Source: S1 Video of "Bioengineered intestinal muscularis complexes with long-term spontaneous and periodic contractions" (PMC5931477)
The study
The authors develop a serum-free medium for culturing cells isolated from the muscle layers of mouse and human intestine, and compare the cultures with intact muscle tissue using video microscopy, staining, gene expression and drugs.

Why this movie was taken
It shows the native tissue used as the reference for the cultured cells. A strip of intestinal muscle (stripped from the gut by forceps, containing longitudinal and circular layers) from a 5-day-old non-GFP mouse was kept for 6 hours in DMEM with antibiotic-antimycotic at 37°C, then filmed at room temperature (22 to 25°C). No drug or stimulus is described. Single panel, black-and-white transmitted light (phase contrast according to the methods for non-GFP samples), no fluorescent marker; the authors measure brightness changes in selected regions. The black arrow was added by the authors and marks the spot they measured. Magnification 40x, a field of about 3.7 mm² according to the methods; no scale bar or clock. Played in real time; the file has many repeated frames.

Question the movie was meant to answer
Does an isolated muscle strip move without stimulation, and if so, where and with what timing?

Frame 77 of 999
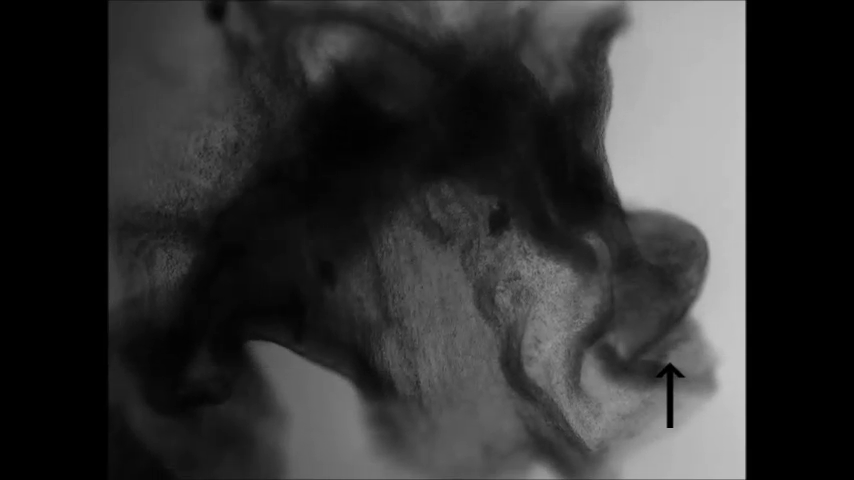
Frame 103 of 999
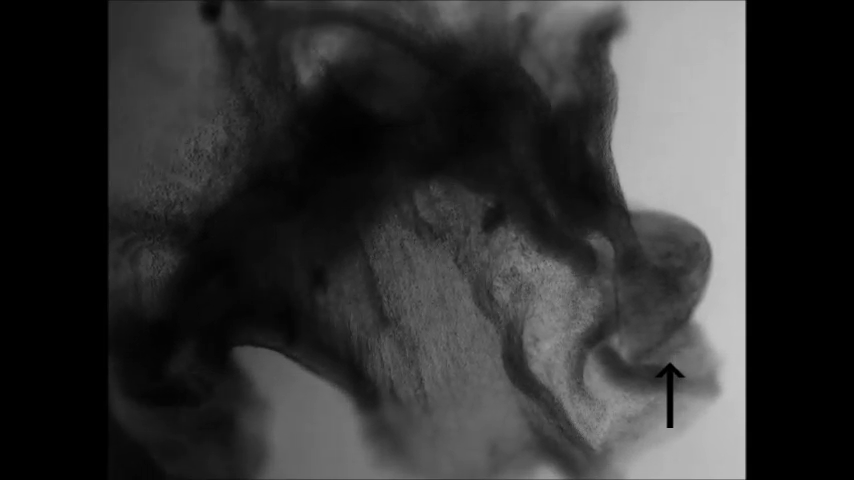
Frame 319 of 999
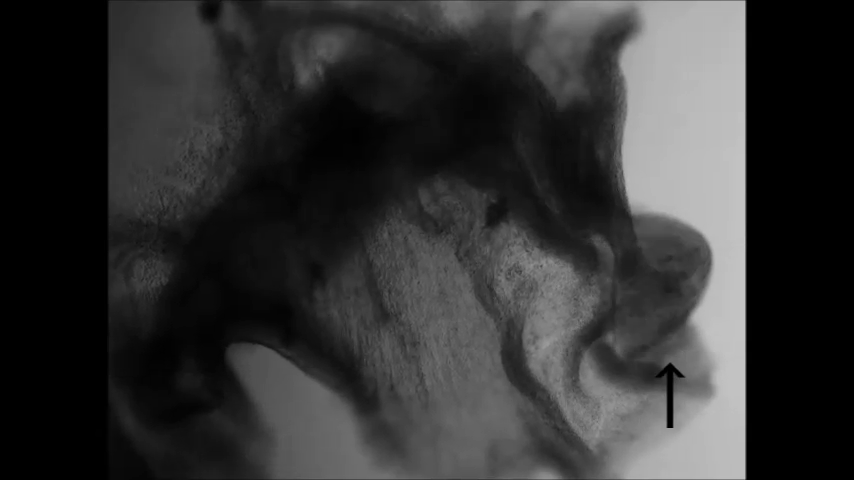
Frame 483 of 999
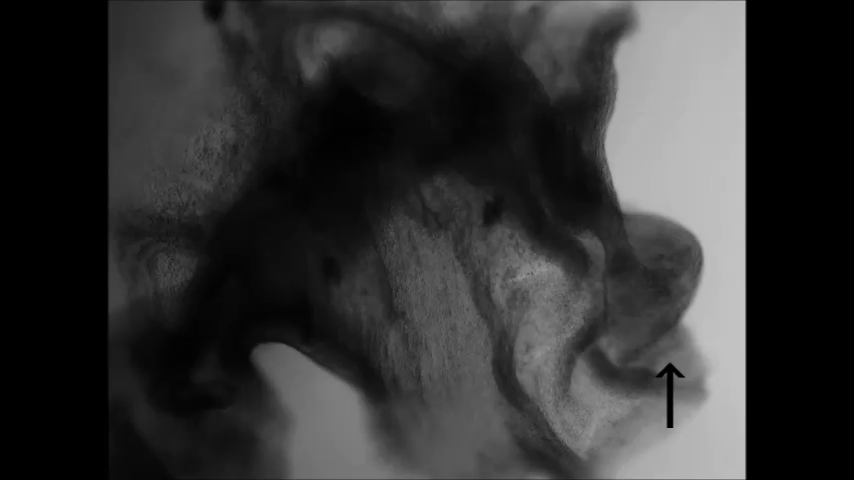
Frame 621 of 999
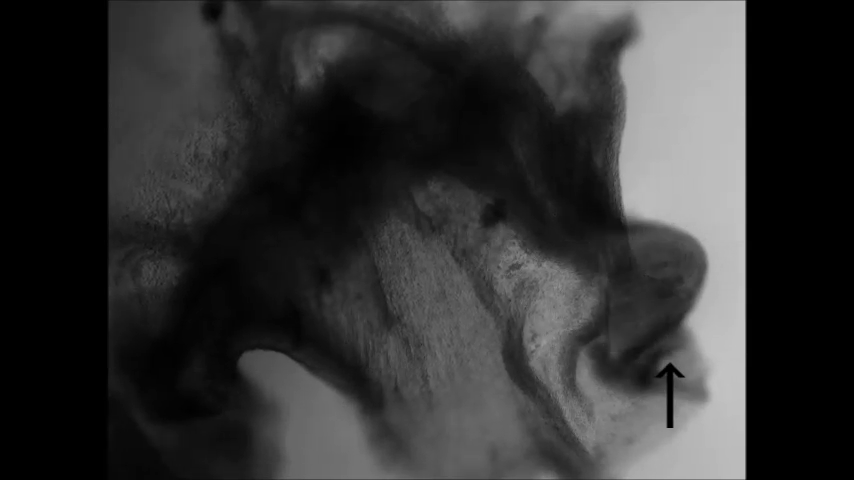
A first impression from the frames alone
Two regions of one small strip run at different rates and slide nearly half a cycle out of step. Seen: the sheet slides toward the thick wall together with the first crease, about 16 to 24 frames after it near frames 343 and 437, and 36 to 40 frames after it at the end. The crease repeats about every 98 frames and the sheet about every 102 to 103. Known: neighbouring ICC regions in mouse intestine can desynchronise at points of low coupling with a slowly growing phase difference (PMC7494877). Inferred: the flap and sheet are separate, weakly coupled pacemaker domains only a fraction of the field apart, perhaps because stripping or folding cut the ICC network. At these rates a full slip would take about 2,200 frames, longer than the movie, so it is unknown whether they would relock or keep slipping. A conducted wave that slows each cycle could give the same drift over this span.

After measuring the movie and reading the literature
Parts of one gut strip drift in timing
In one small piece of newborn mouse gut muscle, the timing of a contracting fold drifted against 7 of 8 tracked neighbouring places over ten beats, but whether separate pacemakers, tissue mechanics or random beat variation cause it was not tested.

The tests that would name the cause cannot be run on these files: there is no calcium or voltage signal, no contraction block, no cut between the parts, and only ten beats. The rate comparison was run and is weak. Beat intervals differ in 1 of 6 places, and not after correcting for six comparisons.

What is seen is a drift in timing. A stripped piece of five-day-old mouse gut muscle squeezes about every 3.3 seconds without stimulus. The dark crease by the arrow contracts on average every 97 frames. In 7 of 8 tracked signals, the moment of greatest leftward or downward motion moves from before the crease to after it, by about 40 to 60 frames, close to half a beat. These signals lie in joined tissue and are not independent. The eighth, the top wall, does not agree.

The first reader's regions need redrawing. The flap slips against its own crease and moves with the neighbouring sheet, and the sheet itself differs from left to right.

Several measurements speak against two clean clocks. The left arm, the best case from contraction times, drifts only about 0.15 cycle by sliding-window phase and does not cross zero. Local area strain in the flap and bright sheet does not repeat the drift. Random jitter at equal rates remains possible. Repeated frames cannot explain a relative lag.

Of six untreated segments in three other strip movies, one slips clearly, with another pair in it locked; one slips less; one is near locked; three could not be tested. The clear case rests on a box that was almost still for the first ten seconds. So strips may be locked or unlocked.

Weak coupling between pacemaker domains is my leading reading at 45%. Mixed mechanical pulls (25%) and random jitter (20%) are live. A wave slowing as it leaves the crease is disfavoured, since most places begin ahead of it. Pacemaker identity and damage by stripping are untested.

The paper plots only the crease in Fig 1C and a histogram of spots; S5 Fig shows single spots. I found no regional phase in the passages read. Its Fourier period is, I infer, too coarse to see a 5% difference.

The nearest work, PMC7494877, reports desynchronisation at weak coupling in whole mouse intestine; PMC3790767 mapped phase over 1 mm² of ileum. What is left as new is small: drifting phase inside one stripped neonatal piece.

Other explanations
1. Mechanical superposition, about 25%: a point's motion sums pulls from several places, and changing strengths shift its apparent phase. For: amplitudes change, the flap follows the sheet and not its own crease, area strain is patchy and disagrees with displacement. Against: lag rises in nearly every tracked place. A two-source fit was not run.
2. Equal mean rates with independent beat jitter, about 20%: not excluded after correction. The parts would still be unlocked.
3. Wave conducted with growing delay from the crease, about 5%: disfavoured because in 7 of 8 signals the minima first lead the crease, but the windowed left arm never crosses zero.
4. Slow approach to a new locked lag, about 5%: several lags flatten between frames 440 and 730; 33 s cannot decide.
5. File artefact: excluded for relative lag.

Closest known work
Nearest: PMC7494877 (opened). Mouse small intestine, contractions desynchronise at points of low coupling with frequency steps and slowly growing phase difference. Same: growing lag between neighbours. Differs: intact intestine mapped along its length under lidocaine.
PMC4740389 (opened): model and mouse maps; local fall in coupling gives frequency steps, gap junction block more plateaus.
PMC3790767 (opened): electrode array on about 1 mm² of adult mouse ileal muscle, phase-shift maps, reduced cooperativity in W/Wv. Same scale; the passages read give time-averaged lag, not drift.
PMC3174222 (not opened).
Left as new: only the drifting lag within a folded, stripped neonatal strip, in 1 movie with 1 clear repeat.

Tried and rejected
First crease box (x640-690, y395-425) brightened in contraction and overlapped the arrow; its periods (98.5-98.8) were dropped. Area strain: too patchy to decide, and for flap and bright sheet it does not support the drift. Top wall: lag slope against the claim, beat matching ambiguous; far-right wall unusable. Notch whole-trace period varied from 98.3 to 102.0 by method. Flow in other strips failed in places (absurd displacements), so block brightness was used; it recovers short periods at the crease in the main movie, but short-period patches also occur elsewhere. A two-source superposition fit was not run.

